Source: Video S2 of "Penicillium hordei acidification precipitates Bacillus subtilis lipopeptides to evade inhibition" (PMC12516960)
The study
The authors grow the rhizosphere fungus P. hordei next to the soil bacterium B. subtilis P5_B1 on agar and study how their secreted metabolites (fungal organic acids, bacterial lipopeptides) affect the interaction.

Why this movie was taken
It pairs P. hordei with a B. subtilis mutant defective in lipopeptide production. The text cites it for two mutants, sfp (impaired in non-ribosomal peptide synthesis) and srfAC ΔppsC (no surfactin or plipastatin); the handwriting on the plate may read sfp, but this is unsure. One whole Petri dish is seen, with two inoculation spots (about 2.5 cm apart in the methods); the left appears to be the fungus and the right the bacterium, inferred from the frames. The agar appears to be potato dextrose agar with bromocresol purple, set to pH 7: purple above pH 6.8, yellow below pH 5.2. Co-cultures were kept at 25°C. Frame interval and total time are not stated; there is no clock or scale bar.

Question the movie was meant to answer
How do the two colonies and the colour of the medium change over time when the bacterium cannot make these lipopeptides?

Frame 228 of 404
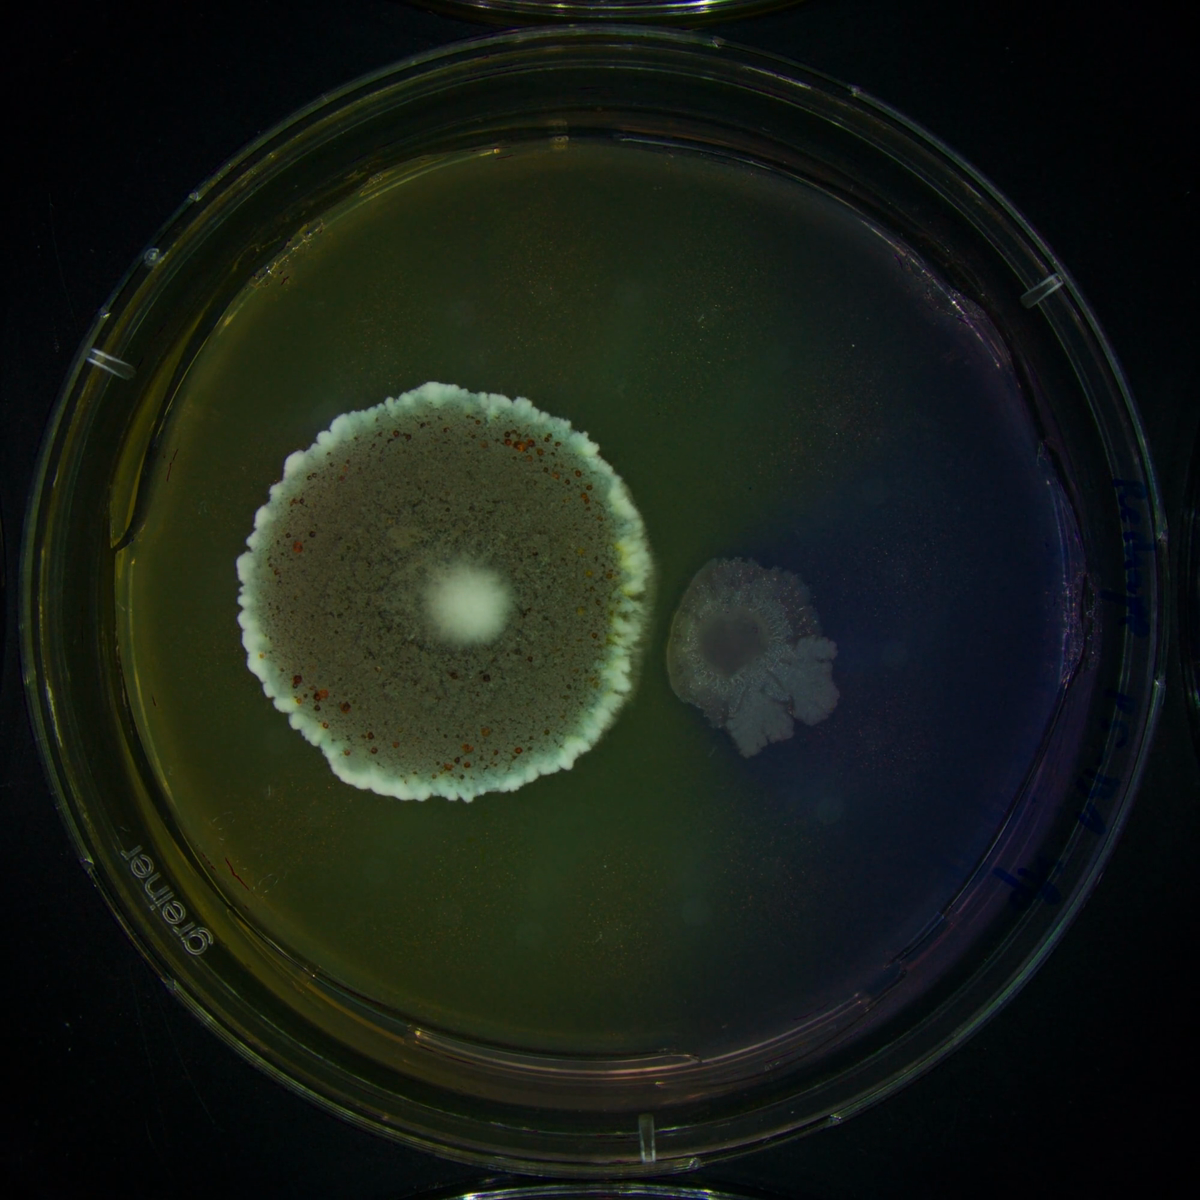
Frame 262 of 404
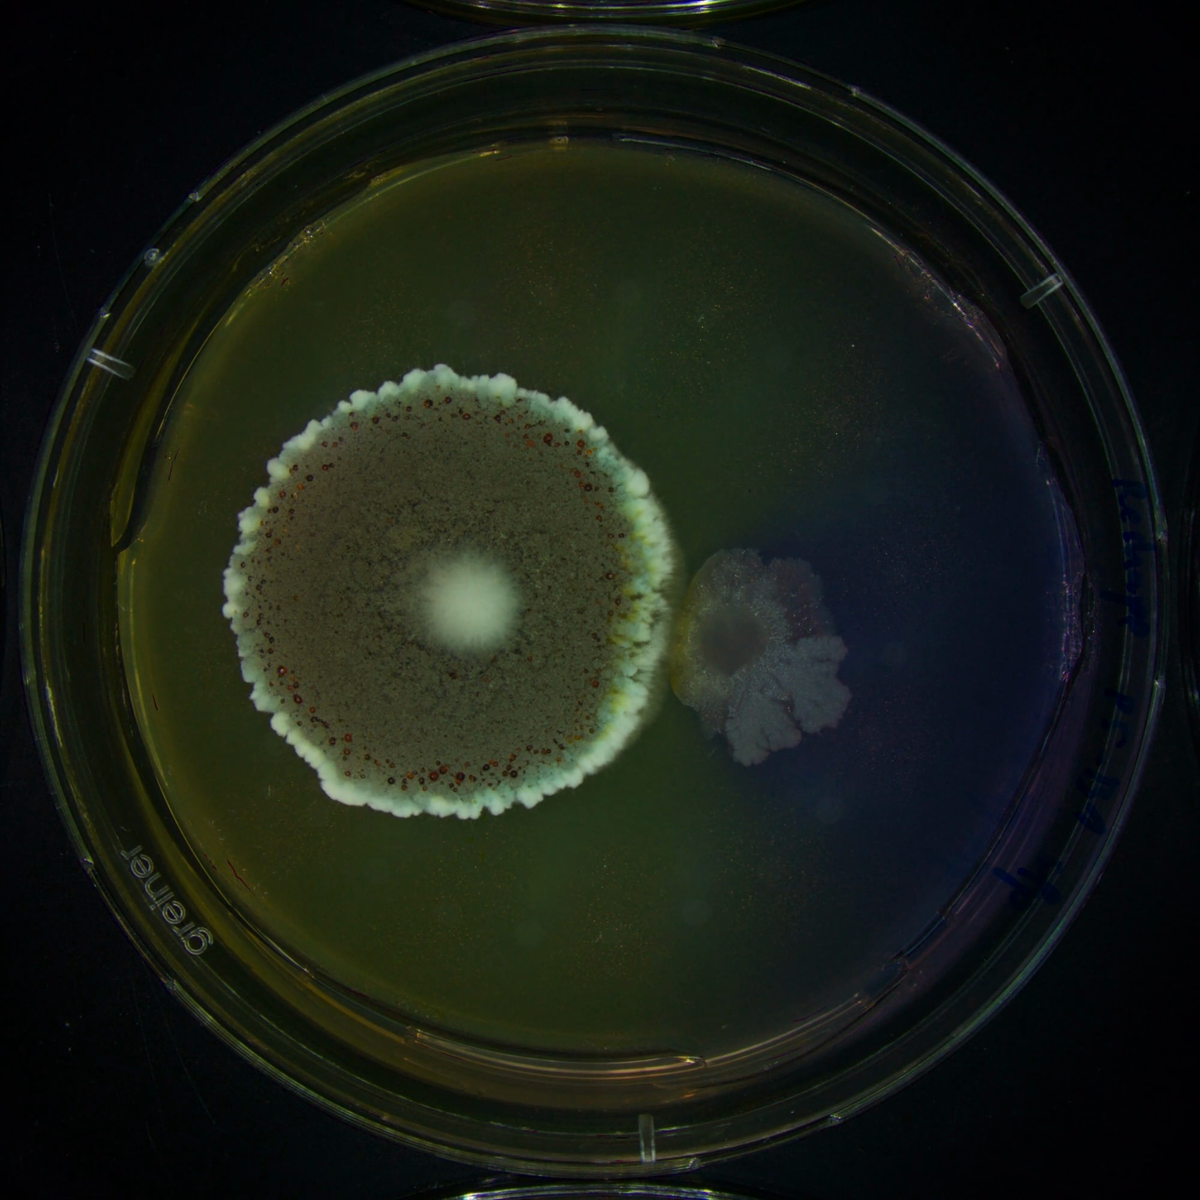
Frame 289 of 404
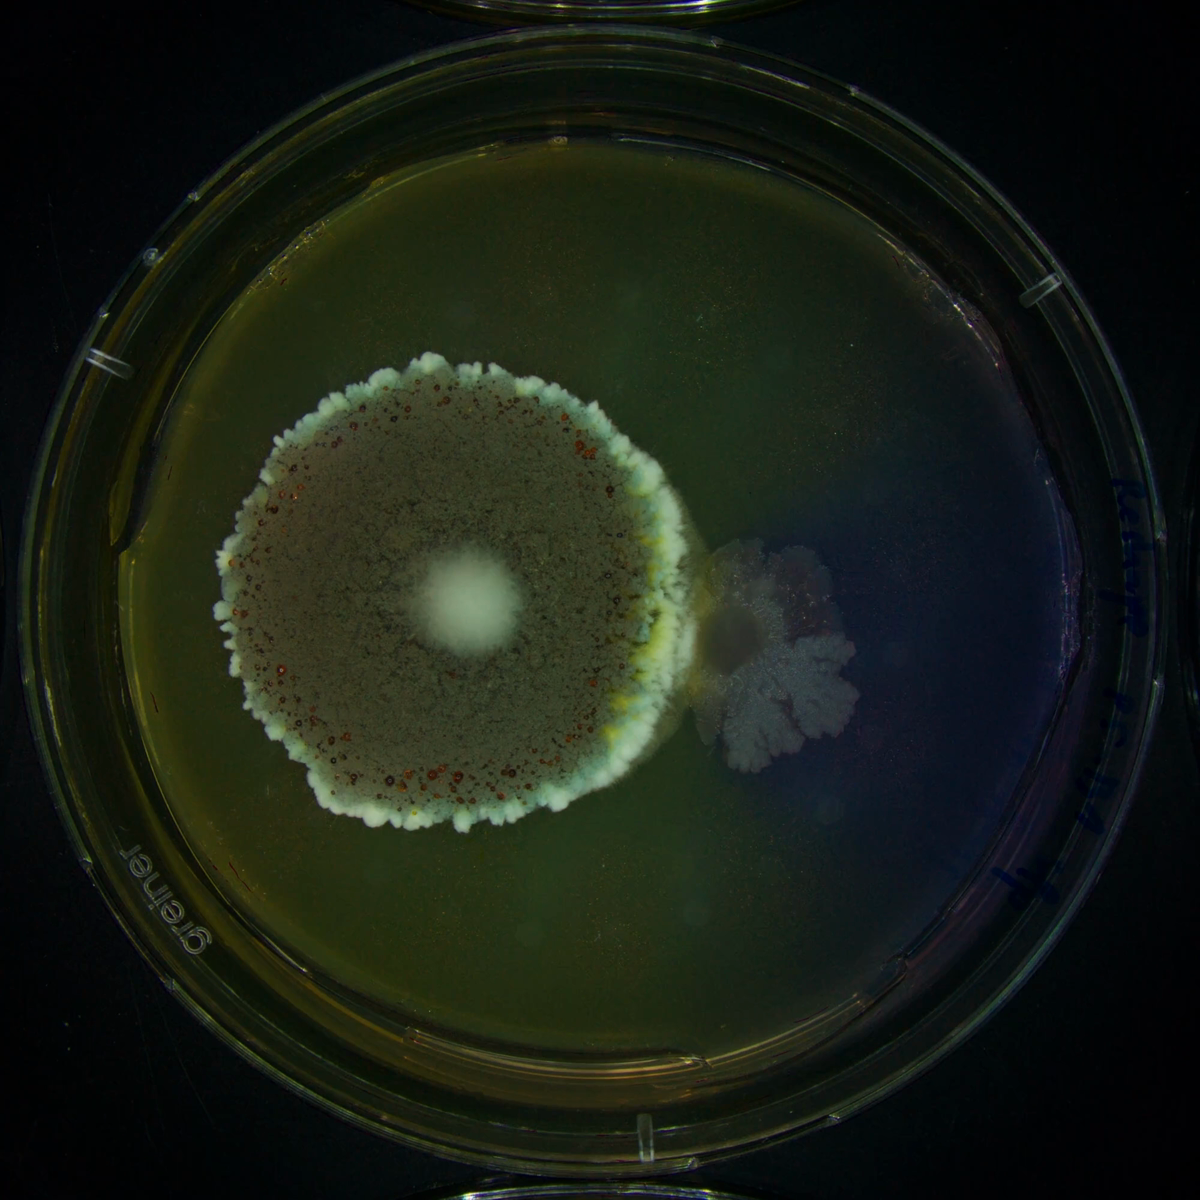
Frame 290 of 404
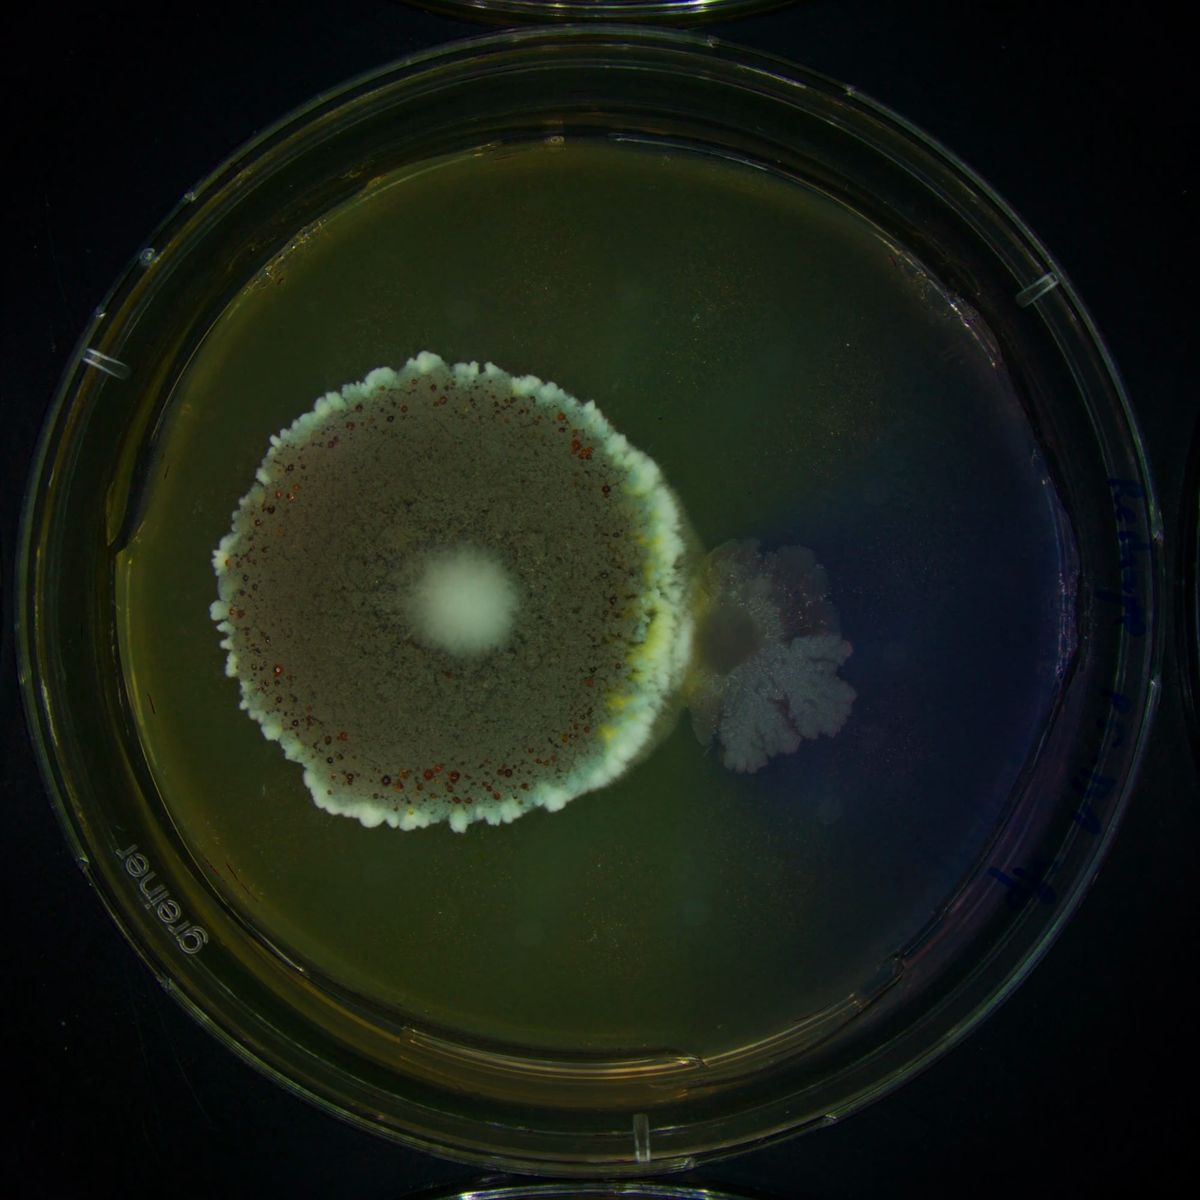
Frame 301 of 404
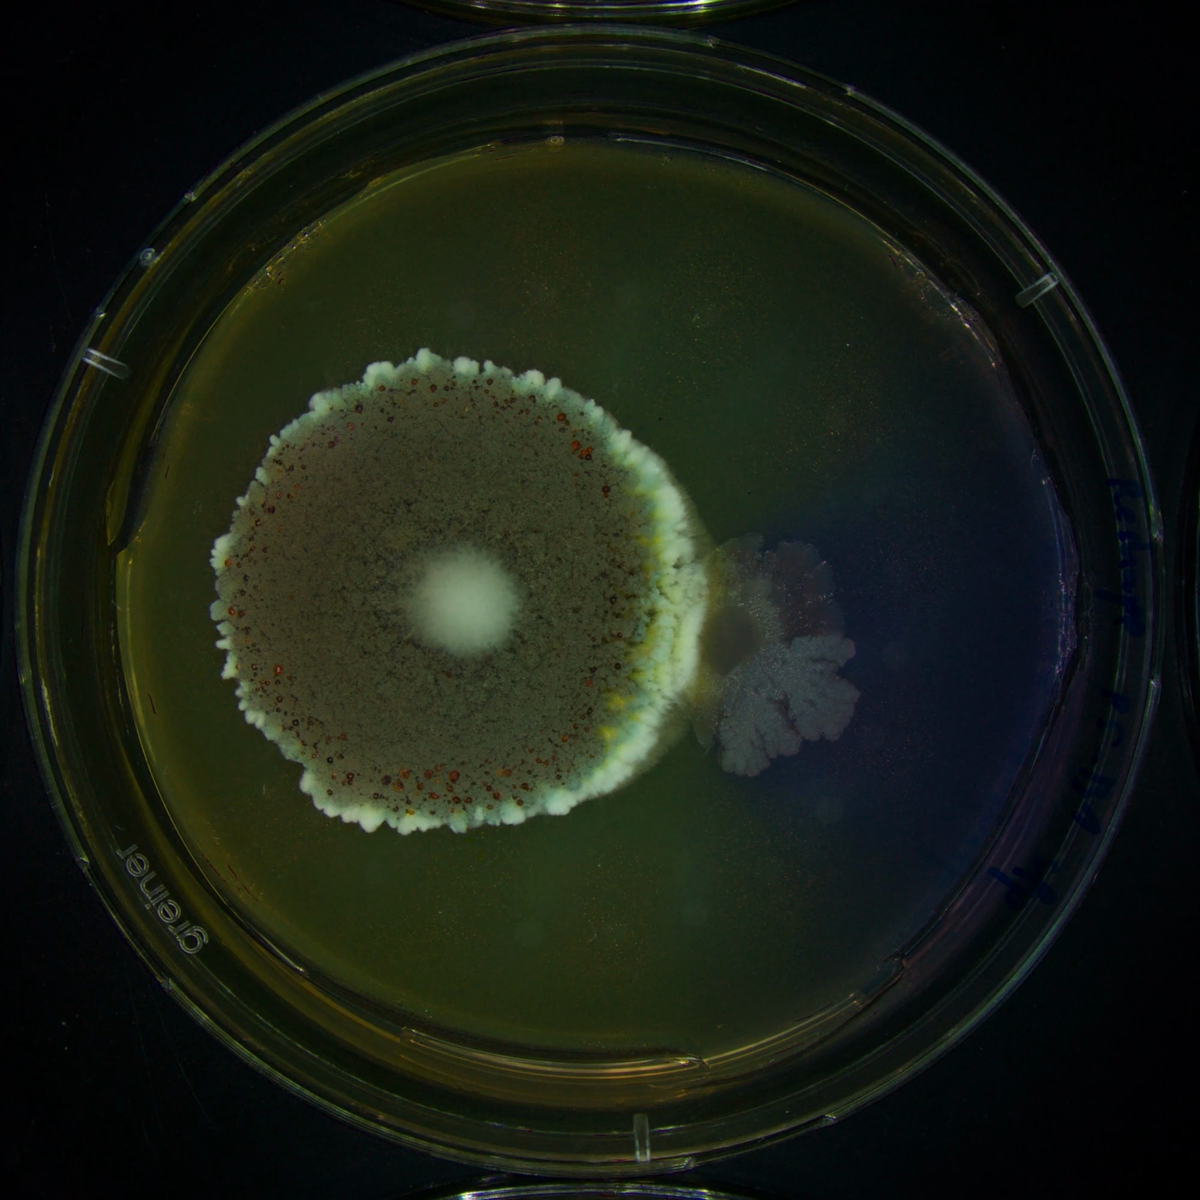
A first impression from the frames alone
The fungus speeds up on reaching the bacterium while the rest of its dense margin nearly stops. Seen: the round P. hordei colony becomes strongly one-sided. Thick white mat pushes out as two bulges over the bacterium, while the opposite dense edge barely moves after about 300. Established: fungi can feed on bacterial biomass, and ambient pH affects their growth. Inference: the mutant does more than fail to inhibit. It seems to offer a growth-promoting patch, through nutrients from cells and matrix, less acidic agar, or relief from self-made acid. This is a stronger claim than loss of antagonism alone.

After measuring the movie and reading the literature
Fungus doubles its pace over a weakened bacterium
In one dish, a Penicillium front advanced about twice as fast after touching Bacillus that cannot make its antifungal lipopeptides, whereas the halt of the fungus's far edge also happened beside the normal bacterium.

The cause is untested: no long fungus-only, killed-bacterium, spent-agar or buffer-patch plate exists in these files, and only one mutant movie. The one-sided growth itself is real, but it combines two phenomena.

The dish was shifted and slightly rotated around frames 289-305, so I aligned frames before measuring. Until about frame 200 the colony grows nearly evenly. The edge facing away from the bacterium then fades: 0.49, 0.21, 0.10, almost zero px per frame. The mutant does not cause this. In the wild-type movie the far edge also falls, from 0.66 to 0.06: 2 of 2 movies. Ageing in self-acidified agar near the dish wall is the likely, inferred reason.

The speed-up differs: 1 of 1 mutant movie, 0 of 1 wild-type, where the facing edge stalls. From about frame 250, as a thin yellowish fringe of hyphae touches the bacteria, the front accelerates, centre first and outer rays later, on 17 of 17 rays. Measured perpendicular to itself, the mat crosses the bacterium at about 1.0 px per frame, against 0.5-0.55 earlier, and reaches 1.3. Bare-agar flanks stay near 0.5 until they slow at the end; 94% of the former bacterial footprint is covered by frame 404. Among stills of the two mutants in Fig 5A, sfp looks clearly one-sided and the double mutant only mildly so.

This goes beyond a front that is merely uninhibited, if the flanks are a fair baseline. But it is no unprecedented boost: the young colony advanced at 1.75-1.9 px per frame. Several results count against direct feeding on cells. The front outside the footprint becomes equally fast after frame 320, and 5 of the 17 rays never cross the footprint. In the wild-type dish, corners beside the bacterium also keep growing at 0.53-0.72. Against a pure pH cause, agar colour predicts speed weakly and inconsistently. Food, vitamins and fresher or less acid agar therefore all remain possible.

The paper reports the invasion and credits the missing lipopeptide barrier; the text read gives no speeds and no growth-promotion claim. Nearest known work shows B. subtilis promoting Aspergillus growth through thiamine, and sfp mutants overgrown by other fungi. What is left as new is a measured, contact-timed, local doubling of front speed on one plate: a new case of a known kind.

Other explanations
Loss of antagonism only (about 0.2 as the whole story): predicts the facing side equal to the bare-agar flanks. True before contact; after it the front is about twice as fast. The flanks are in older, more acid agar, so they are an imperfect baseline.

Acid relief or less depleted agar, without feeding (about 0.35): for, early growth on purple agar was fast, fronts outside the footprint are as fast as those on it after frame 320, and the blue fraction ahead of the facing front rises from 0.23 to 0.34 (partly bacterial grey). Against: away from the bacterium colour predicts speed weakly (Spearman 0.38 pooled, -0.27 at frames 110-180, -0.02 at 180-260, +0.28 at 260-330, +0.36 at 330-400), the bluer upper flank is slower than the lower one, and the change on central rays is tied to contact.

Dish geometry and ageing (likely for the far-edge stall, unlikely for the speed-up): far edge faces the near wall and stalls in 2 of 2 movies.

Mat filling in behind an already advanced fringe (about 0.1 as the whole; contributes to the first burst at 3-15 deg): fringe leads the mat. Against: speed stays high for over 120 frames, and the fringe itself moves about 1.2-1.5 px/frame, read by eye from kymographs.

Plate movement: rejected after registration.

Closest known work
PMC12516960 (source, opened): same overgrowth; no kinetics or growth-promotion claim in the text read.

PMC7574024 (nearest outside paper, opened in passages): B. subtilis with Aspergillus nidulans; co-culture fungal colony about 30% larger, bacteria supply thiamine to hyphal tips. Same: B. subtilis promotes a mould. Differs: other fungus, motile cells moving on hyphae, mechanism shown, no lipopeptide mutant or separate colony being overgrown.

PMC8573961 (opened in passages): sfp mutants of B. subtilis isolates lose inhibition of Fusarium; no-inhibition colonies are surrounded or overgrown. Same: mutant class and overgrowth. Differs: endpoint scores, no speeds in passages read.

PMC6779839 (opened in passages): Burkholderia and conditioned media raise Mortierella growth. Differs: other partners.

PMC11130161 (abstract only): B. subtilis surfactin against A. niger; opposite outcome.

Left as new: the measured 2-fold, contact-timed, local speed-up of P. hordei at a lipopeptide mutant, on one plate, and its separation from the generic far-edge stall.

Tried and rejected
Raw positions (plate moved up to about 20 px; corrected). Fixed-threshold tracker failed on the far side late, and the steepest-edge tracker locked onto internal edges on the facing side; each used only where valid. Some single-ray values (e.g. 0 deg at frame 240) are tracker jumps, so ray onsets near frames 245-251 are approximate. First normal-speed mask lost the mat after frame 260 and gave zeros; redone. An agar-colour law for speed was weak and changed sign with time. The 147 px maximum for the upper bulge's distance off the footprint includes ordinary flank mat and is not used. S1 late frames differ strongly from neighbour to neighbour, so only multi-frame averages are used; S1's frame interval is unknown, but its early speeds (1.2-1.5) are similar. Searches for fungi feeding on bacterial colonies gave no closer match.

